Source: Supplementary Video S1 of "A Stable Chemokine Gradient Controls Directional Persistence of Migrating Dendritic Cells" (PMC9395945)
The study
The authors use a microfluidic chamber, in which three laminar flows merge, to expose mouse dendritic cells to controlled soluble chemoattractant fields, either steady or changing in time. They film the cells live to ask what kind of gradient information they use.

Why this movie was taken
It is the basic steady-gradient condition. Mature (LPS-treated) bone marrow-derived dendritic cells from Lifeact-EGFP mice sit unconfined on a fibronectin-coated surface. Green is Lifeact-EGFP, which labels F-actin. Red is 10 kDa dextran Alexa Fluor 647, a stand-in for the chemokine CCL19 (50 nM at the source); brighter red means more CCL19, here towards the right. Flow runs perpendicular to the gradient. Single panel, confocal, 37 °C. The caption gives images every 2 s over 61 min, but the printed clock runs from 00:00:00 to 01:11:22 (apparently h:min:s, though labelled min), so the exact timing is unsure. No scale bar is visible in the frames shown.

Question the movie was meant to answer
How do the cells' shape, position and movement behave over time in a steady CCL19 gradient, and does this depend on where a cell lies in it?

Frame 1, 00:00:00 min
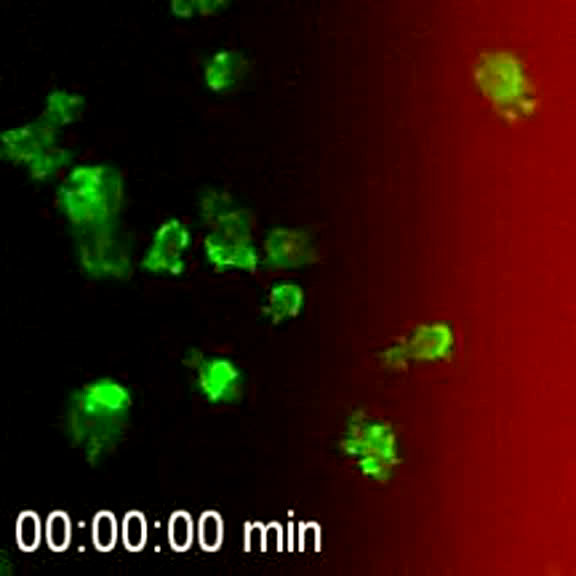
Mature dendritic cells are built to leave inflamed tissue and find lymph nodes. LPS maturation raises CCR7, the Gi-coupled receptor for CCL19. In dendritic cells and other leukocytes, uneven receptor signalling across the cell favours Rac- and Arp2/3-driven actin protrusion at the front and myosin contraction at the rear. Here the cells are unconfined, so they need integrin grip on fibronectin to crawl. CCL19 is also known to desensitise and internalise CCR7, so a cell's response may change with exposure time and with local dose. The flow continually renews the field, which should stop the cells from reshaping it much by consuming chemokine. The experiment can therefore ask whether cells follow a fixed slope, and whether low, steep and near-saturating regions differ.

At the start, most cells sit where dextran reports little CCL19, and only a few lie on the rise or near its top. Many are already polarised, but not in one common direction. The cell on the slope has a rounded, F-actin-rimmed body toward the source and a thin tail behind, as expected of an up-gradient crawler, whereas a cell in the low zone concentrates F-actin on a side roughly perpendicular to the gradient. Lifeact shows where F-actin lies, not movement, so direction remains to be seen.

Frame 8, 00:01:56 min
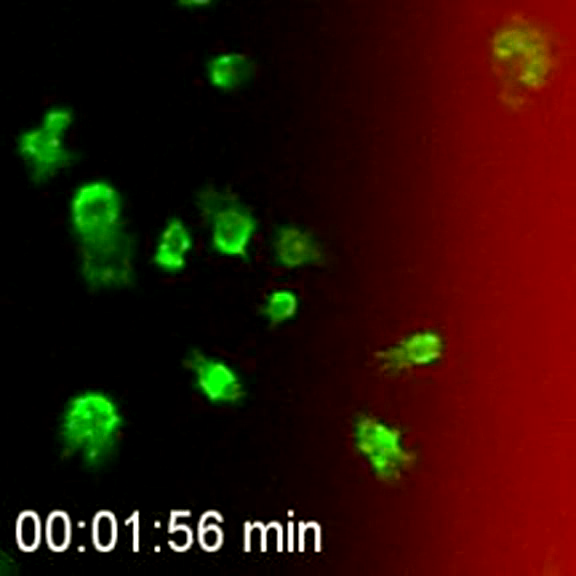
Most of the dendritic cells are remodelling their F-actin faster than they are travelling, and the slope has not yet given them a shared direction. In the low-CCL19 zone, several protrusions withdraw: one cell pulls in its broad, F-actin-rich edge and rounds up, while another disperses its dense F-actin cap into a ragged rim around the body. Protrusive actin is probably being dismantled while cortical contraction gathers the cells in. This could be ordinary exploratory turnover or a reaction to recent chemokine or flow exposure; the frames cannot separate these.

On the rise, the tailed cell draws its body slightly back toward its tail, so its polarised shape did not predict up-gradient crawling over these two minutes. Its lower neighbour elongates and edges slightly toward the source. The clearest traveller is the cell in high CCL19, which moves mainly across the gradient with its tail trailing. Other cells do not share its heading, arguing against passive transport by flow.

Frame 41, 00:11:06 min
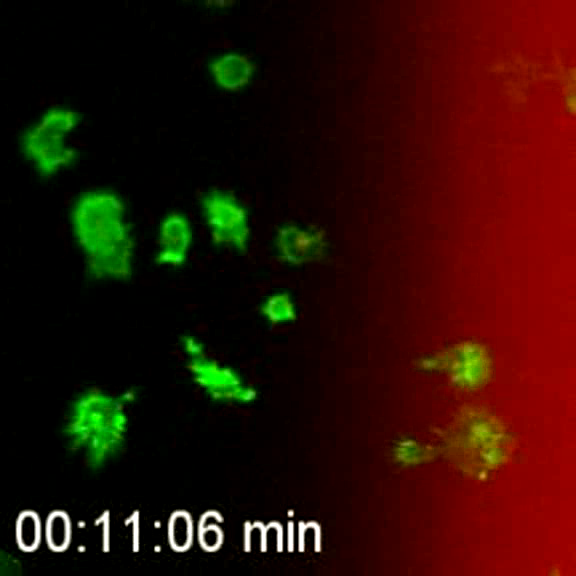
The cells on the rise and in high CCL19 now head up-gradient, while those in the low zone remodel in place. The lower cell on the slope pushes out a broad, thin front toward the source, then its body follows; its compact, F-actin-rich rear lags behind a narrow neck. Its front advances faster than its rear releases, so adhesion on fibronectin, or slow rear contraction, probably limits the step. Its tailed neighbour advances fitfully, spreading and partly withdrawing before moving up-gradient tail-last, so its initial polarity did match its later heading. The high-zone cell turns from its earlier cross-gradient path toward the source and nearly leaves the field, trailing thin processes.

Low-zone cells still grow spikes and stretch, so their actin machinery is active but yields little net travel. Probably too few CCR7 receptors are engaged there, but concentration and slope differ together, so the movie cannot yet say which matters. Movement perpendicular to the flow further argues against drift.

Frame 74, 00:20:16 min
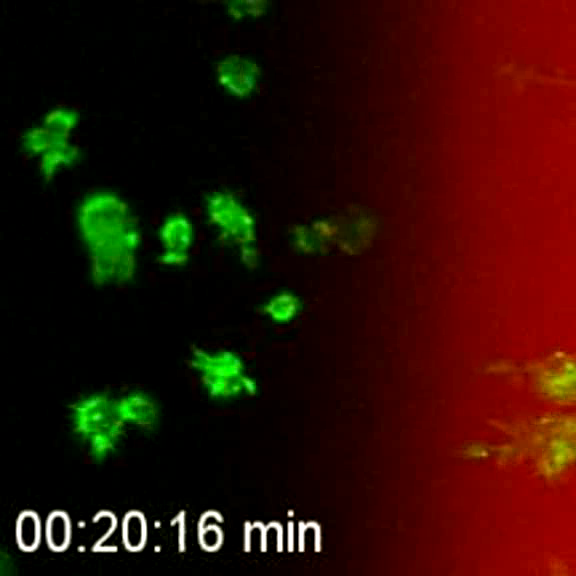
The dendritic cells already on the rise keep heading up-gradient, and a cell at its foot now begins to respond. Both leading cells carry their F-actin-rich bodies toward the source until they meet the edge of the field. The lower cell's compact rear is dragged along on a thinning neck, so its rear adhesions do release, but late. The cells have not stalled in high CCL19, so any CCR7 desensitisation there has not yet stopped migration.

The foot cell first extends small protrusions, then over the last few minutes grows a broad, faint front up-gradient while its rear hardly moves. The dextran profile looks steady, so rising CCL19 probably did not trigger this. More likely, an exploratory protrusion reached the rise and was stabilised by stronger CCR7 signalling.

Deeper in the low zone, a large cell's side protrusion largely retracts, and another cell puts out a rounded lobe toward the source only at the end. Whether that lobe persists will show if it is more than exploration.

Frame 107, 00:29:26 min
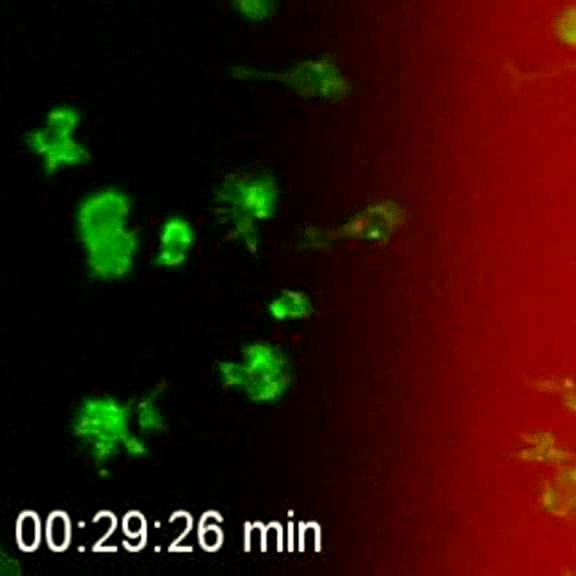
The responding zone is moving outward: dendritic cells just below the visible CCL19 rise are now recruited one by one, while those farther out stay in place. One rounded cell reshapes for about four and a half minutes without getting far, then polarises and crawls steadily up-gradient for the rest of the interval, its body leading and a long tail trailing. The foot cell's up-gradient front persists: its bulky rear empties forward into the body and thins to a tail, so that protrusion became productive migration.

Two neighbours respond less cleanly. One spreads a broad front toward the source and shifts that way; the other grows a side lobe, withdraws it, and gathers F-actin on its source-facing side, leaving fine spikes, probably retraction fibres, behind.

The dextran profile still looks steady, so these staggered starts probably reflect chance protrusions and differing CCR7 sensitivity, with feedback locking in a front once signalling is uneven enough. In the deeper low zone, the rounded lobe noted earlier thins, shrinks to a knob and re-forms raggedly, which favours exploration.

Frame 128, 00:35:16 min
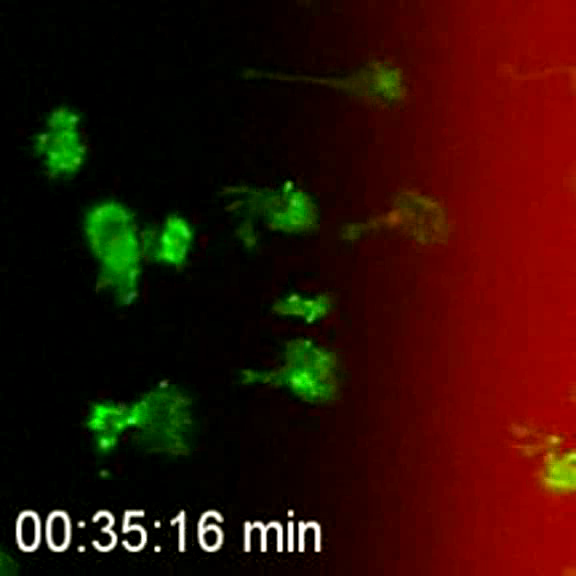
The response now reaches deeper into the low-CCL19 zone, where one dendritic cell turns a tentative protrusion into a large front. Its ragged lobe swells within a few minutes into a broad, thin fan toward the source, while the F-actin-dense rear shrinks but stays nearly in place, joined by a narrow neck. My earlier reading of this lobe as exploration now looks wrong, although the rear has yet to follow. CCL19 below visible dextran levels may be enough, since the dextran profile still looks steady.

Closer to the rise, the recruited cells keep moving up-gradient. The cell that left fine spikes spreads, then carries its body forward, trailing splayed processes. The upper tailed cell's body advances while its tail tip barely moves, so the tail stretches thin, probably held by adhesions; the foot cell's tail instead comes along.

Neighbours differ: a large low-zone cell extends mainly across the gradient, and two others stay put. Distance alone therefore does not decide who responds; individual sensitivity or chance probably contributes.

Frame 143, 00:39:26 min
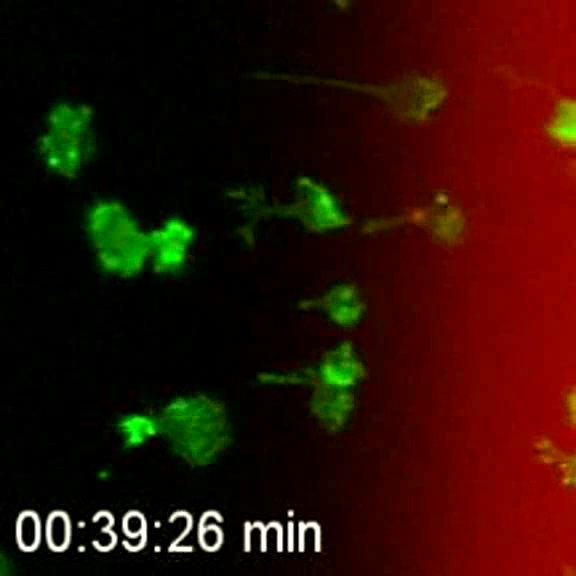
The response in the low-CCL19 zone becomes real migration: the cell with the broad fan now brings its rear along. Its F-actin-dense rear gathers into a compact knot and slides forward gradually as the front advances, probably because myosin contraction is pulling old adhesions off the fibronectin. Dextran is barely visible there, so a shallow, weak field seems enough for this cell.

Nearer the rise, a small elongated cell gathers into a rounded front with a trailing tail and moves up-gradient. Its lower neighbour also advances, but its front spreads across the gradient into two lobes, probably competing protrusions. The spiked cell pulls away from its splayed processes, which stay anchored behind it.

The large low-zone cell withdraws its cross-gradient extension and bulges toward its stationary neighbour, so that extension was exploratory. In high CCL19, a cell body appears at the field edge, apparently joined to the long tail already there; this hints at less direct movement, but most of its path is out of view.

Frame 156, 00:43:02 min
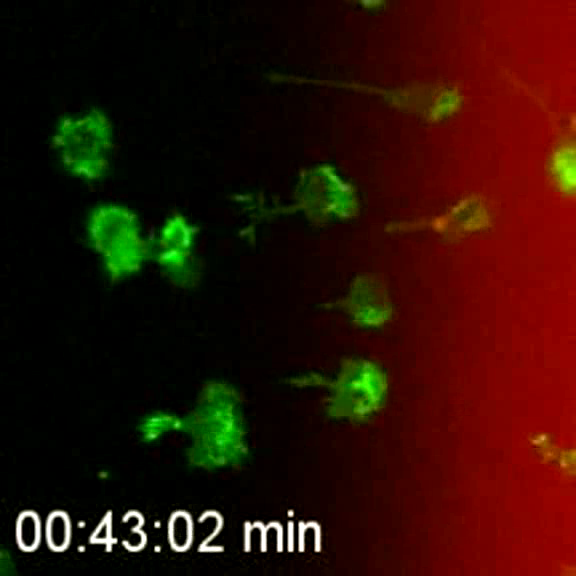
The dendritic cells from the rise well into the low-CCL19 zone now advance up-gradient as coordinated units. The fastest cover more than twice the distance of the slowest, but the order does not follow local dextran: the small and two-lobed cells lead, the fan cell is close behind, and the upper tailed cell, in higher dextran, covers less. Once polarised, a cell's pace therefore probably depends little on local dose. The two-lobed cell resolves its competition: its lower lobe shrinks and F-actin concentrates on the source-facing side, probably because one Rac–Arp2/3-driven front outcompetes the other. In the fan cell, the rear knot now keeps pace with the front. The spiked cell spreads but gains little ground while its splayed processes stay anchored.

Recruitment may be reaching the farthest cell: it extends a faint source-facing edge and its body gradually follows. In the low-zone pair, a thin lobe emerges beyond the smaller cell, mainly across the gradient. The large cell now bridges to that neighbour, so either cell could own the lobe.

In high CCL19, the visible edge cell moves across the gradient. Near-saturated CCR7 could weaken its directional cue; the nearby process stays anchored, arguing against simple drift.

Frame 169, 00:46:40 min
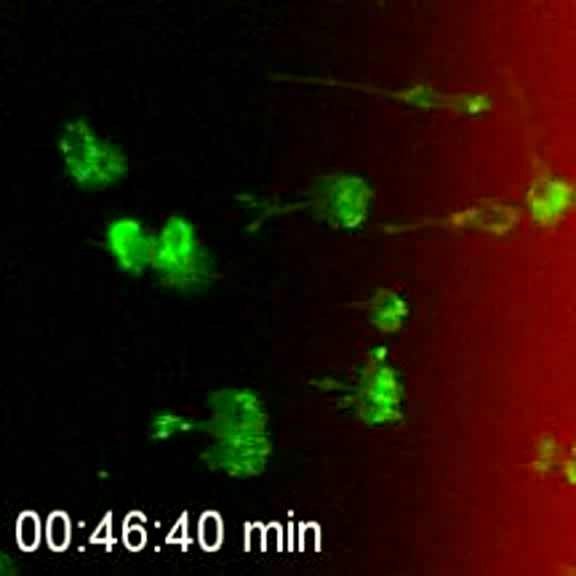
The recruited dendritic cells keep advancing up-gradient, but their fronts outrun their rears. The upper tailed cell stretches into two F-actin-rich bulges while its tail tip barely moves, and the foot cell's tail lengthens behind its moving body, probably because adhesions release slowly. The fan cell's front briefly notches, then refills, but its rear knot lags again. The spiked cell, stalled before, now advances, its processes still anchored.

I called the two-lobed cell's competition resolved; it now pushes a knobbed protrusion across the gradient, so its front is not fully locked in.

In the low zone, the large paired cell pulls in its outer edge and loses about a quarter of its Lifeact signal, while the side carrying the smaller cell and the lobe gains about as much and the sum stays constant. The lobe, widening obliquely toward the source, is therefore probably the large cell's own front pushed past its neighbour. The farthest cell extends a similar oblique lobe.

In high CCL19, the edge cell crosses the gradient and slips slightly down it, consistent with a weak directional cue. The dextran rise is steady until the last half minute, when it flickers outward and then back toward the source, too briefly to explain the cells' behaviour here.

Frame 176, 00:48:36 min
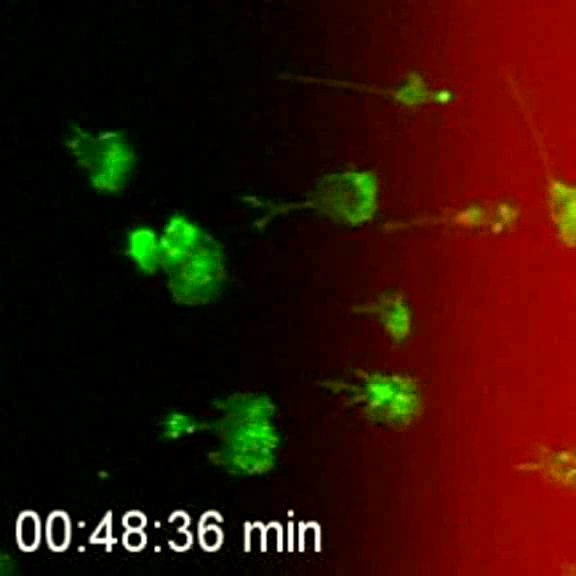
The farthest low-CCL19 dendritic cells now pull in their rears, turning their oblique lobes into slow up-gradient movement. The farthest cell gathers F-actin on its source-facing side as its opposite edge thins into ragged processes, probably retraction fibres. Of the pair, the large cell's old body compacts into a small dense mass against its neighbour as the lobe beyond keeps broadening obliquely toward the source, while the smaller cell keeps its ring-like body between them. The large cell is thus probably draining past its neighbour into its new front. The fan cell's rear knot catches up again.

The two-lobed cell withdraws its cross-gradient knob and then advances, so that protrusion was transient. On the rise, the upper tailed cell's leading bulge condenses into an F-actin knob and retreats toward its body, while the foot cell clumps its F-actin and stalls. Dextran returns to its usual profile within one frame and then holds steady, and neighbours still advance, so a changing field is an unlikely cause.

The high-CCL19 cell turns slightly toward the source as it continues across the gradient, so its directional cue may be weakened rather than lost.

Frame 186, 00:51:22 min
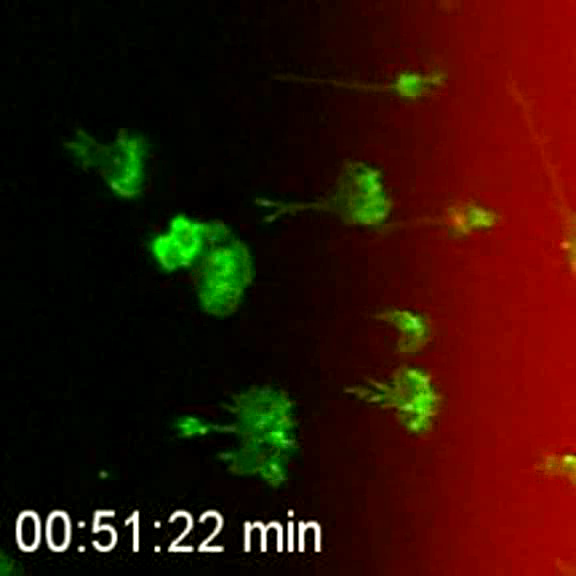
The dendritic cells in the low-CCL19 zone now keep pace with those approaching the rise, while two cells already on the rise stall. The fan cell's rear knot moves forward with its front, and the two-lobed cell advances behind a crescent of F-actin on its source-facing side. The spiked cell's splayed processes, long anchored, draw together and slide forward, so its rear adhesions are probably releasing. In the pair, the large cell's compact, F-actin-rich remnant and its smaller neighbour come together into one bright mass, as the broad lobe moves off obliquely up-gradient. The farthest cell advances too, but its ragged rear stays attached.

On the rise, the upper tailed cell loses its F-actin knob and re-extends a thin process without net progress, and the foot cell pulls its front back. CCR7 desensitisation could contribute, but another cell in even higher dextran keeps moving and slips out of view, so dose alone does not explain the stalls.

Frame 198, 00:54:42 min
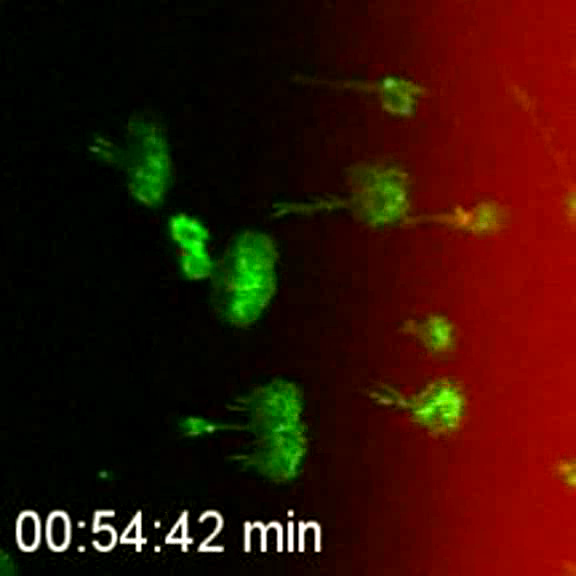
The low-CCL19 dendritic cells now organise into broad fronts facing the source, with their rears following. The farthest cell widens its front across the slope and advances as its ragged rear slides forward. In the pair, the broad leading mass swings from an oblique to a nearly direct up-gradient heading, while the bright mass behind it narrows to a two-lobed strand and is drawn along. Two clearly separate cells stood here for the first half hour, and the leading mass now holds nearly as much Lifeact signal as the large cell did. Probably the large cell has passed its smaller neighbour, which forms most of the strand, although Lifeact does not mark cell borders. The fan cell advances slowly, its rear knot lagging slightly.

Near the rise, the small cell and the formerly two-lobed cell advance fastest, the latter now compact. The upper tailed cell withdraws its front process and moves back as its tail shortens, probably contracting from both ends. The foot cell re-forms a rounded front and edges forward. Its rear clump shows extra dextran signal, perhaps endocytosed, so its stall was temporary, which argues against lasting desensitisation there.

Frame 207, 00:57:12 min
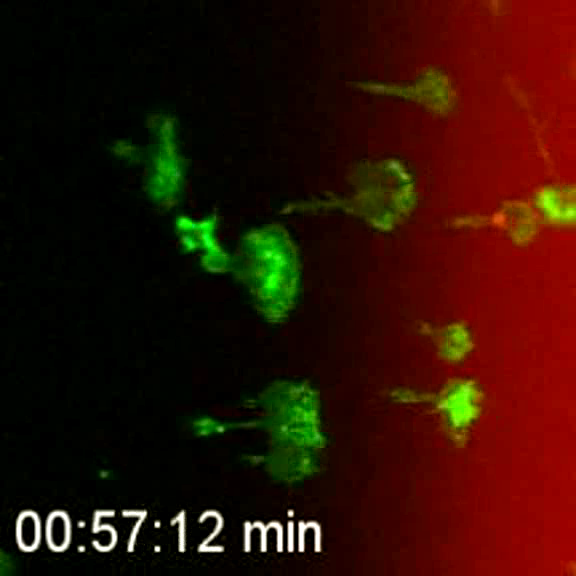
The stalled dendritic cells near the source restart, showing that their pauses were reversible. The upper tailed cell squeezes into a narrow, F-actin-rich strand, then opens a fan-shaped front up-gradient as its long-held tail slides forward within about a minute. Contraction probably freed its rear adhesions, so lasting CCR7 desensitisation now looks unlikely there too. The foot cell also advances, carrying its dextran-bearing clump, now with F-actin mainly around the body's rim.

The spiked cell instead ruffles its margin and gains little ground, though its neighbours advance.

In the low zone, the fan cell's front outruns its knot, although both advance. The farthest cell narrows and draws in its ragged rear. The pair's leading mass outruns the bright strand, which becomes angular and stretched, as if pulled between adhesions and its contact with the cell ahead.

A bright cell re-enters from the source side, moving down-gradient toward the foot cell. It still pulls on the long process anchored in high CCL19, so it is probably the cell that left the field there early on and has since made little net progress. Near-saturated CCR7 could blunt its directional cue, but cell contact or random turning could also explain this reversal.

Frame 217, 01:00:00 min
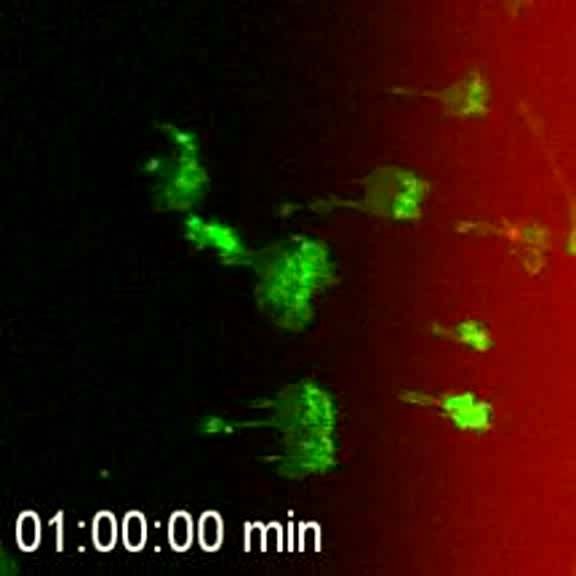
The dendritic cells shift F-actin to their source-facing sides while their rears release, so most advance up-gradient. The spiked cell shows the shift best: its rim-wide F-actin gathers into a dense patch facing the source, probably as one Rac–Arp2/3-driven front wins. Its body gains only a little ground while its tail tip moves little. The upper tailed cell makes the clearest step, front and tail moving together.

In the low zone, the pair's angular strand loses its corners, condenses into a knobbed rod and slides forward as the leading mass pushes a new bulge up-gradient. The strand makes no front of its own yet, so the small cell is probably being towed or steered by its contact with the large one. The farthest cell advances while its upper end thins into a long, F-actin-tipped process.

In high CCL19, the foot cell splits its front into two lobes, one pointing across the gradient. The bright intruder slips across the gradient and back toward the source, its long process following, so its down-gradient excursion was brief and gives little evidence of a lasting loss of direction.

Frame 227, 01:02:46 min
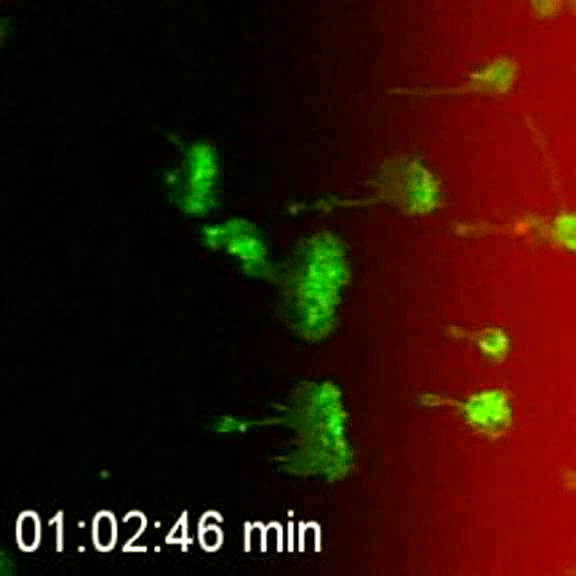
The low-CCL19 dendritic cells now line up their F-actin as broad fronts facing the source, so even where dextran is barely visible, direction is sensed across the whole cell width. The pair's leading mass fills in the gap between its bulges and becomes one smooth band across the slope, probably as separate Arp2/3-driven protrusions merge. The strand behind beads and thickens into a body of its own while a faint bridge still joins it to the mass ahead, as expected of a small cell following in contact. The farthest cell withdraws its long upper process into a similar band. The fan cell's knot moves forward while fine, probable retraction fibres persist.

On the rise, the small cell and the formerly two-lobed cell round up and bring their tails along, whereas the upper tailed cell stretches again as its tail tip stays anchored.

The foot cell withdraws its cross-gradient lobe and aligns with the source. The bright intruder then reappears against its front, so I was too quick to call that down-gradient excursion over; contact or weakened sensing near saturation both remain possible.

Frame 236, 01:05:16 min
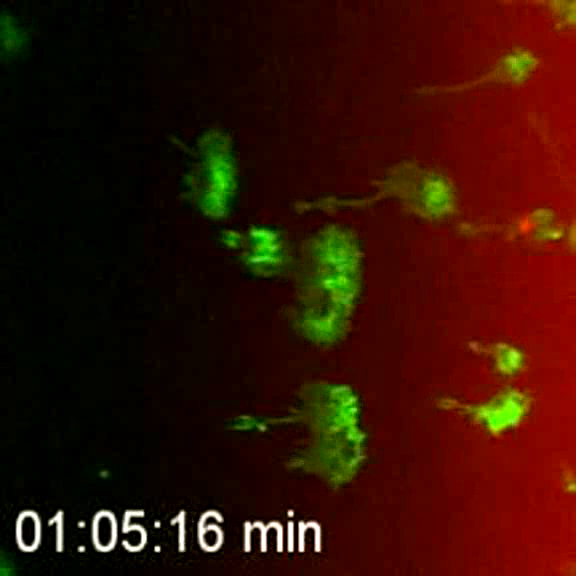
The dendritic cells keep migrating up-gradient as their rears catch up. Only in the last 16 seconds does dextran jump outward, by more than a cell width. No cell reverses, but the change is too recent to test whether polarity tolerates it.

In the pair, the trailing strand shortens and gathers into a compact, F-actin-banded body with its own trailing knob. It advances faster than the leading mass, and the bridge between them becomes barely visible. This supports a small cell following closely behind the large one. The leading mass's even F-actin band develops a hollow, probably local actin remodelling.

The farthest cell lengthens its front across the slope and advances, and another cell edges in behind it from the lowest-CCL19 side. The upper tailed cell's anchored tip releases, whereas the spiked cell's tail lags as F-actin condenses at its front.

The intruder leaves the foot cell's front early, but the foot cell barely advances, so that contact alone does not explain its stalling.

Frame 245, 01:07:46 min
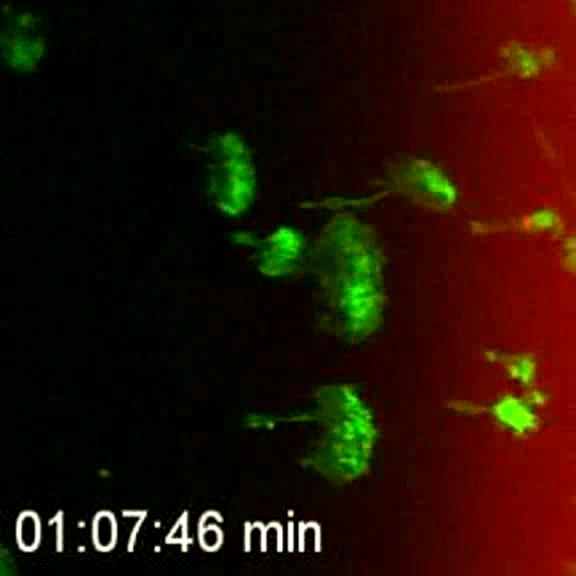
The low-CCL19 dendritic cells keep moving up-gradient while the dextran profile swings in and out several times, by up to about two cell widths, each excursion lasting roughly a minute or less. The whole profile moves together, so the flow has probably become unsteady. Established polarity survives such brief swings, which may simply be too fast for cells to follow. In the pair, the trailing body gathers its F-actin bands into a dense patch facing the source, with its knob following. It now looks like a polarised crawler, fitting a separate cell, although a membrane link may still exist in the faint zone between the two. The leading mass fills its hollow, then concentrates F-actin in part of its front while a thin, actin-poor sheet trails, showing local turnover without loss of direction.

The fan and farthest cells advance with their rears, and the newcomer behind them enters obliquely up-gradient.

On the rise, the spiked cell redistributes its round F-actin patch through a ring into an oblique source-facing band but gains almost no ground, so actin polarity alone does not ensure travel. The formerly two-lobed cell pushes out a small bud beside the small cell. The upper tailed cell advances, whereas the foot cell mainly draws its rear forward.

